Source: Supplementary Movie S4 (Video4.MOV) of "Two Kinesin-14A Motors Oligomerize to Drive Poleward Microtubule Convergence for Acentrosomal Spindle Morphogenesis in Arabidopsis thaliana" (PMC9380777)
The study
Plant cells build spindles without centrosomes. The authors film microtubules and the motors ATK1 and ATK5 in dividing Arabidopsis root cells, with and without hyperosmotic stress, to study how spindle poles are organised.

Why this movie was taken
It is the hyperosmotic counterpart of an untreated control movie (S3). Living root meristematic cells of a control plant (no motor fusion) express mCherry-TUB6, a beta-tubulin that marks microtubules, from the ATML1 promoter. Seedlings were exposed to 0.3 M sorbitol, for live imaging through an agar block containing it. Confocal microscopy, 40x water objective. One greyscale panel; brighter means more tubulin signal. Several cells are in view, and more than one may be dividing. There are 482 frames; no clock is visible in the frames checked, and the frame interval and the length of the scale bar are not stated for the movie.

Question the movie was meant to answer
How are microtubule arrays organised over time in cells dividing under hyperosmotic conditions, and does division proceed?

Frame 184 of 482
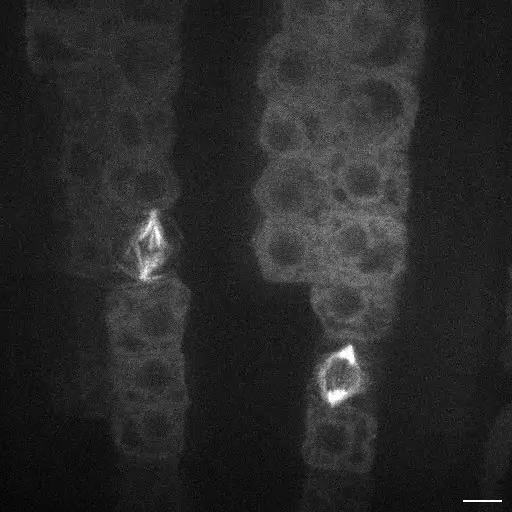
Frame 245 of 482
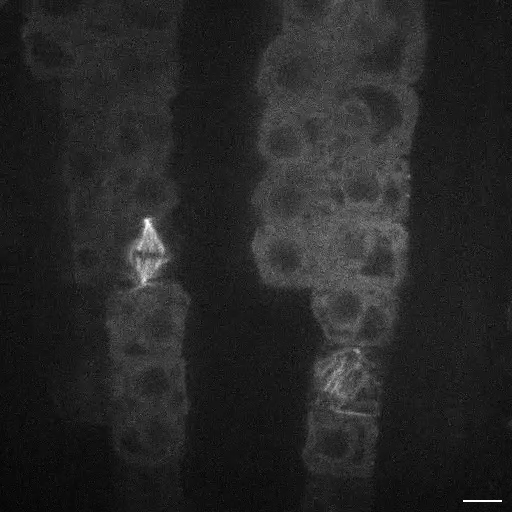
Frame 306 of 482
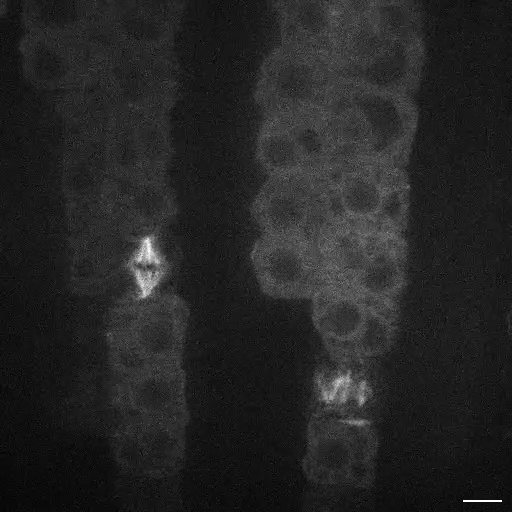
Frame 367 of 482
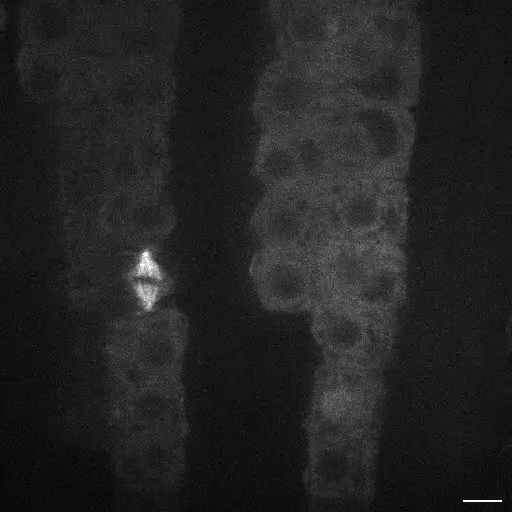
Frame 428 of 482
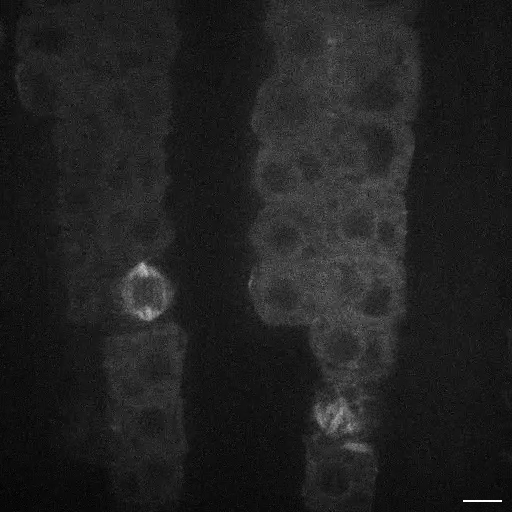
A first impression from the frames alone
Anaphase arrays bow outward into a round cage instead of lengthening. Seen: in both cells the polar caps shrink and the interzone opens while the pole-to-pole distance barely changes. Flank microtubules bow outward, and the younger array becomes nearly as wide as long. The notes report that the control array lengthens by about a quarter. Established: antiparallel interzonal microtubules can slide and push poles apart. Inference: poles already close to the end walls may be blocked, so growing or sliding fibres buckle sideways and chromosome separation relies on anaphase A. Alternatively, sliding itself is weak and the cage is simply peripheral bundles left around the separating chromatids.

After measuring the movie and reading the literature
Stressed root spindles barely lengthen in anaphase
In two of two dividing root cells filmed under sorbitol, the spindle barely lengthens while its polar caps shorten, and dim outer microtubules are left as a rounded shell; whether those fibres are being pushed into a bend was not tested.

What could not be tested comes first. Chromosomes are unlabelled, one plane was imaged, the end walls could not be measured automatically, and no fibre was cut or bleach-marked. Mechanism is therefore inferred, and the sample is two cells in one root.

An unstressed Arabidopsis root spindle lengthens as chromosomes part. In Video3 the array grows from about 6.5 to 8.4 µm within roughly six frames and narrows. Video1 and Video2 also lengthen, so elongation is seen in 3 of 3 controls.

Under sorbitol, 2 of 2 cells hardly do so. The older stays at 8.3-8.8 µm and the younger goes from 8.1 to 7.8, while both widen about 1 µm. Local pole measurement shows 5-11% separation against about 45% in Video3. Meanwhile the polar caps shorten, opening a gap from about 1.2 to 4.2 µm. The round cage is real. Roundness alone is not diagnostic: unstressed Video2 is only 1.2-1.3 times as long as wide in anaphase.

Absolute length suggests a reason. Pole-to-pole distance before anaphase is already 6.8-7.2 µm under sorbitol against 5.0-5.3 in Video3, and all three finish at 7.4-7.6. Poles lie near neighbouring cells in the younger stressed cell and the extended control. A length ceiling is plausible, but Video1 reaches about 12 µm, so the shared end length fails for one control of three.

Buckling is neither supported nor excluded. In the younger cell the flank peaks hold at 4.5-4.7 µm from frames 407 to 427, with steady brightness, while the middle empties; they separate later, with the phragmoplast. That fits dim outer fibres being uncovered. The older cell is less simple: one flank moves out by 0.5 µm, then separation falls from 4.6 to 3.7 µm, and flank tubulin rises about half. New or redistributed microtubules must contribute there. Weak or opposed sliding also remains possible.

The paper prints the round stage in Fig 3A at 105'30'' beside an elongated control. The text read concerns pole focus and delay, not anaphase length; it says kinetochore fibres shadow interpolar ones, and Fig 10 draws the latter bowed. Eight searches gave no matching plant case. What remains is a modest measurement of a published panel.

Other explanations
1) Sliding fibres push blocked poles and buckle: about 20%. For: nearly fixed poles, curved flanks, outline wider in 2 of 2, early 0.5 µm outward shift of one flank in the older cell. Against: resolved flank separation is flat in the younger cell during most cap retraction and falls in the older after 184; the younger's late widening coincides with the phragmoplast. Not tested by cut or bleach mark.
2) Sliding weak or opposed under stress, for example by Kinesin-14 at the poles (ATK1/ATK5 foci, Figs 4-5): about 25%. For: the caps take 35-40 frames to retract, whereas Video3 elongates in about 6 and is a compact phragmoplast about 12 after onset. Against: poles still creep apart 5-11%; nothing separates it from lack of room.
3) Focus, bleaching, saturation or tilt: about 5%. Against: two cells about 240 frames apart agree, and the same measurement detects elongation in the control. Tilt is not fully excluded in one plane.

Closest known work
Nearest paper opened: PMC9380777, the source itself (Fig 3A). Same cell and same round stage, printed. Left as new: only the measurement that 2 of 2 stressed cells barely elongate and widen while the caps retract, and the timing of flank signal.
Not opened, openings of abstracts only: PMC5372008 (anaphase A review) and PMC5192431 (anaphase B review), which define pole-ward movement without pole separation and sliding; PMC9235856, human spindles compressed along their axis gain twist, not plant and not osmotic; PMC4290452, fission yeast spindle elongates against compression. Eight searches returned no plant osmotic case of non-elongating anaphase; they cover only titles and abstracts in open PubMed Central.

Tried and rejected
Percentile-threshold tracking in fixed windows lost the drifting younger cell and clipped the older one. Transverse kymographs used wrong equator paths (right column) and are not used. Automatic wall finding from intensity dips jumped between 4 and 6 µm in the control and was rejected. Steady outward migration of flank peaks was sought: not found in the younger cell during cap retraction; in the older a 0.5 µm outward shift of one flank (164-179) was followed by inward movement; the jump of the right peak from 0.77 to about 2 µm in both cells is a switch between peaks, not motion. Control pole finding after frame 76 follows the phragmoplast and was ignored. Video1 and Video2 were measured by outline only.

